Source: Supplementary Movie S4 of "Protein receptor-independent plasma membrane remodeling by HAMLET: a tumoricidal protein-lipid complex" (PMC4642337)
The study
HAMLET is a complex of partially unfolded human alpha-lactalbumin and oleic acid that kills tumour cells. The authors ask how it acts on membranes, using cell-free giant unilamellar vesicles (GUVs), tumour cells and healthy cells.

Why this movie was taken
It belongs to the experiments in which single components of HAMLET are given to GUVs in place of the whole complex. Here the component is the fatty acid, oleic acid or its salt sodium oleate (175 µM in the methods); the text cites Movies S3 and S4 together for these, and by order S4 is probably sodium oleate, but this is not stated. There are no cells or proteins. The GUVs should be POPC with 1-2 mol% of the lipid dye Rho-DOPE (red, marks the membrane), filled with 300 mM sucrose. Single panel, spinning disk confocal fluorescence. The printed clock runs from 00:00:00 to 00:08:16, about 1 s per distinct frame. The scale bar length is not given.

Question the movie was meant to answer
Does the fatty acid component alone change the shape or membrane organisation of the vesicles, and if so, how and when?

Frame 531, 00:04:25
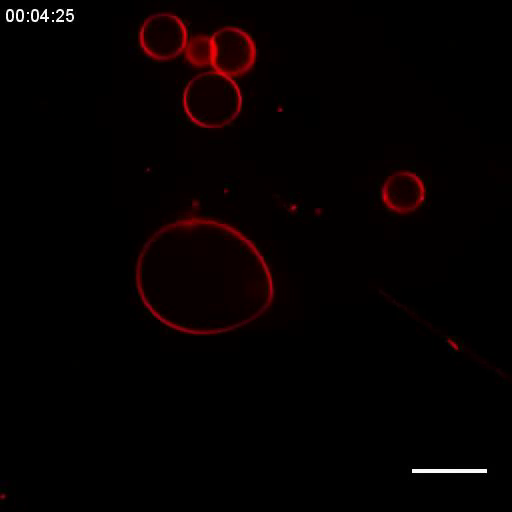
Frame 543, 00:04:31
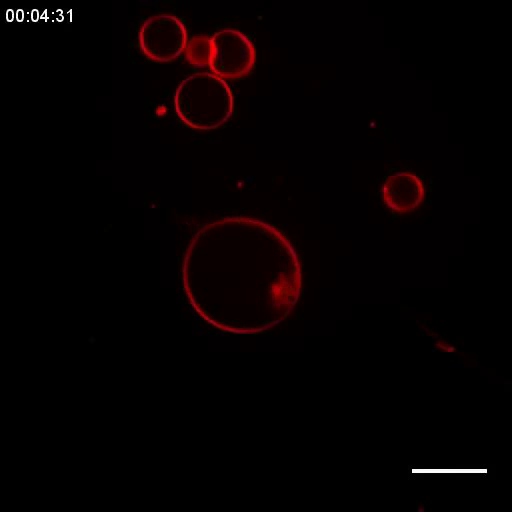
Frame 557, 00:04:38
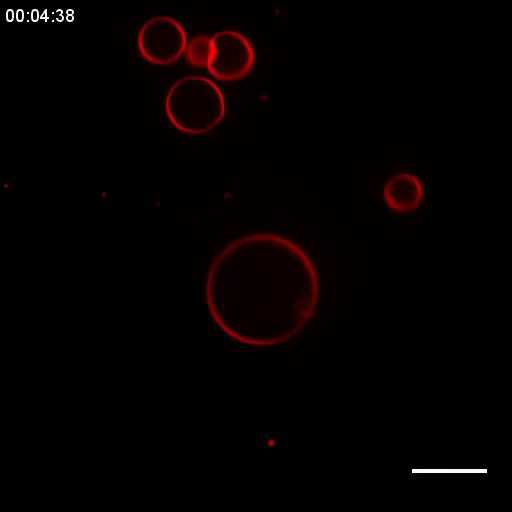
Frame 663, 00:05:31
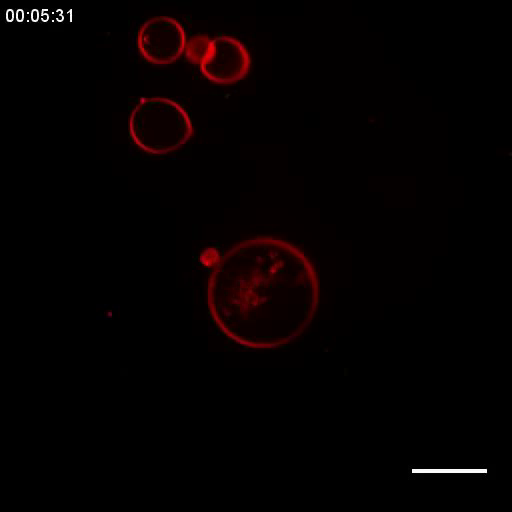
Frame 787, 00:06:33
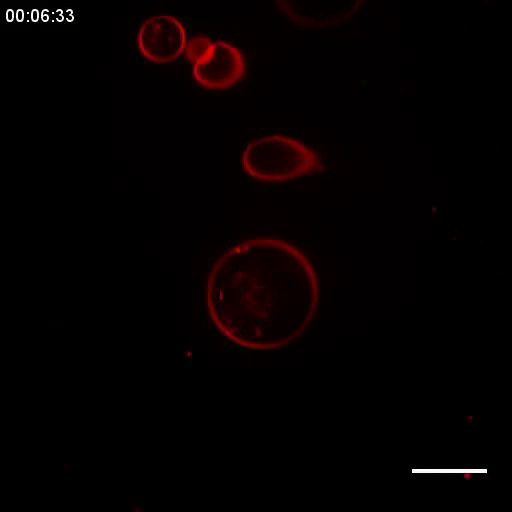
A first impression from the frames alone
Internal membrane is first seen when a pulled vesicle relaxes. Seen: lumens that looked empty at the start show clumps or strands in the largest vesicle as its egg shape relaxes (from about 00:04:27), in the left chain vesicle just after a short teardrop (00:05:26), and in the freed vesicle late in its teardrop (by 00:06:47). Inference: the pull gathers hidden spare area or draws a tether, and release feeds it inward as tubes or buds. This would make mechanical release, rather than fatty acid dose alone, the trigger for where and when internal membrane appears. In the freed vesicle the clumps precede final rounding, so retrieval of the tether may matter more than the last recoil. Movement through the plane could also reveal older structures.

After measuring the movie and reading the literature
Inner membrane follows some vesicle releases, not all
In a film of artificial vesicles exposed to a fatty acid, three of five clear stretch-and-release events are followed by the first sight of membrane inside the vesicle, but the two earliest releases left nothing inside, so release alone is not the trigger and time of exposure may explain it.

Giant lipid vesicles exposed to fatty acid were filmed for about eight minutes. The first reader saw internal membrane first when a pulled vesicle relaxes, and proposed that mechanical release is the trigger. The tests that would prove this, z-stacks and pulls at set times with and without oleate, are not in the data, and the counts go partly against it.

The described sightings are real. The largest vesicle is egg-shaped at frame 525 (aspect 1.19) and round by 551; a haze and then a clump grow at its pointed end. Its central lumen was empty in 259 of 259 usable frames before 527 and occupied in 66 of 69 at 660-800. The left chain vesicle makes a short teardrop (1.26 at 645) and shows its first spot at 649. The freed vesicle has a clump by 813-815, before it rounds.

But the movie holds five clear releases, and only three were followed by internal membrane. The freed vesicle was stretched against its partner, let go at 447-449, and showed nothing in 127 of 127 kept frames from 400 to 659. The largest relaxed at 413-421 and showed an outward thread instead. Release is not sufficient. It does not look necessary either: two of five S3 vesicles viewed closely gained internal signal unpulled, and the right chain vesicle had specks and a strand while egg-shaped.

Onset times carry limits. The left chain and freed vesicles blur just before their clumps appear. In the largest, a faint haze may start at the peak of stretch, and the detector ignores the zone near the rim. Its contents later recur about every 32 seconds, which argues against cargo hidden earlier, but steady circulation before onset was not shown.

Two readings remain close. In one (about 45%), fatty acid supplies spare area and relaxation lets it go inward once exposure is long enough. In the other (about 40%), internal tubules simply appear with time. Early and late releases separate perfectly, so these data cannot tell them apart. Tension, curvature preference and connection to the rim are inferred.

The paper reports internal tubules with oleate and shows stills in Fig 2D, with no mention in the passages read of pulling. The nearest opened work shows tension recruiting luminal nanotubes reversibly; inward storage on deflation is also known. What is left as new is the timing, in three vesicles, and the early-late difference, in two.

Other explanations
(1) Time- or dose-dependent internal tubulation with release coincidental, about 40%. For: early versus late separates all five events perfectly, so time and release are fully confounded; S3 gains without a pull; the paper reports internal tubules from oleate. Against: onset at the relaxing tip in the largest. The tracker puts aspect above 1.10 in 4.5% (largest) and 6.2% (left chain) of frames, so coincidence is unlikely there, but in 44% (freed) and 34% (right chain), partly from contact errors, so theirs is weak.
(2) Older structures brought into the plane, about 12% for the largest and 30% for the other two. For: defocus just before the clump in the left chain and freed vesicles; outside features of the largest move along the rim from about frame 370 but reverse direction, so a full rotation before onset is not shown; the detector does not see near-rim material. Against: after onset the largest vesicle's contents recur every 64 frames (about 32 s; autocorrelation 0.67 for lumen median, only 0.31 for the clump peak), with a longest off run of 11 kept frames against 259 before.
(3) Capture of an outside bud or tether, about 10%, for the largest only. For: an outside protrusion at the same angle at 549. Against: the inside clump is seen earlier.
(4) Noise or display artefact, under 2%: strong, lasting signal.
Percentages are judgements; rivals 2 and 3 can act in single vesicles alongside the others.

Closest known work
Nearest: PMC8564416 (passages opened): vesicles hold area in luminal nanotubes; tension draws them into the outer membrane, and in phase-separated asymmetric GUVs tubes are recruited and re-formed reversibly. Same principle; differs in lipids, controlled aspiration, and tubes present before the pull. PMC6081385: inward nanotubes in charged asymmetric GUVs on osmotic deflation, no pull. PMC10859933: POPC GUVs store excess area as inward buds and bud chains on deflation; some are resorbed on swelling; no fatty acid or pull. PMC9224789: review noting growth and division of POPC vesicles fed oleate. PMC4642337 (source): internal tubules with oleate, no mechanical timing. Left as new: the timing at release in fatty-acid-treated single-lipid vesicles, and the early-negative, late-positive order in two vesicles. Refs 28-29, the most likely prior reports, were not read.

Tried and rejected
First radial tracker lost the largest vesicle after frame 417; its later values were discarded. One watershed run returned nothing. The replacement merges the right chain vesicle with its neighbour from about 530 to 880, so aspects of 1.3-1.5 there were not used, and gives isolated false spikes elsewhere, removed by an area filter. Cross-section growth of the largest (outer radius 56 to 62 px) was not read as area growth because focus also changed. Thresholding failed for the right chain vesicle. The circulation test against hidden older cargo favours new appearance in the largest but is not decisive, because steady circulation before onset was not shown. Not possible here: z-stack, photobleaching, no-oleate pull control, scorable unpulled vesicles in this movie.

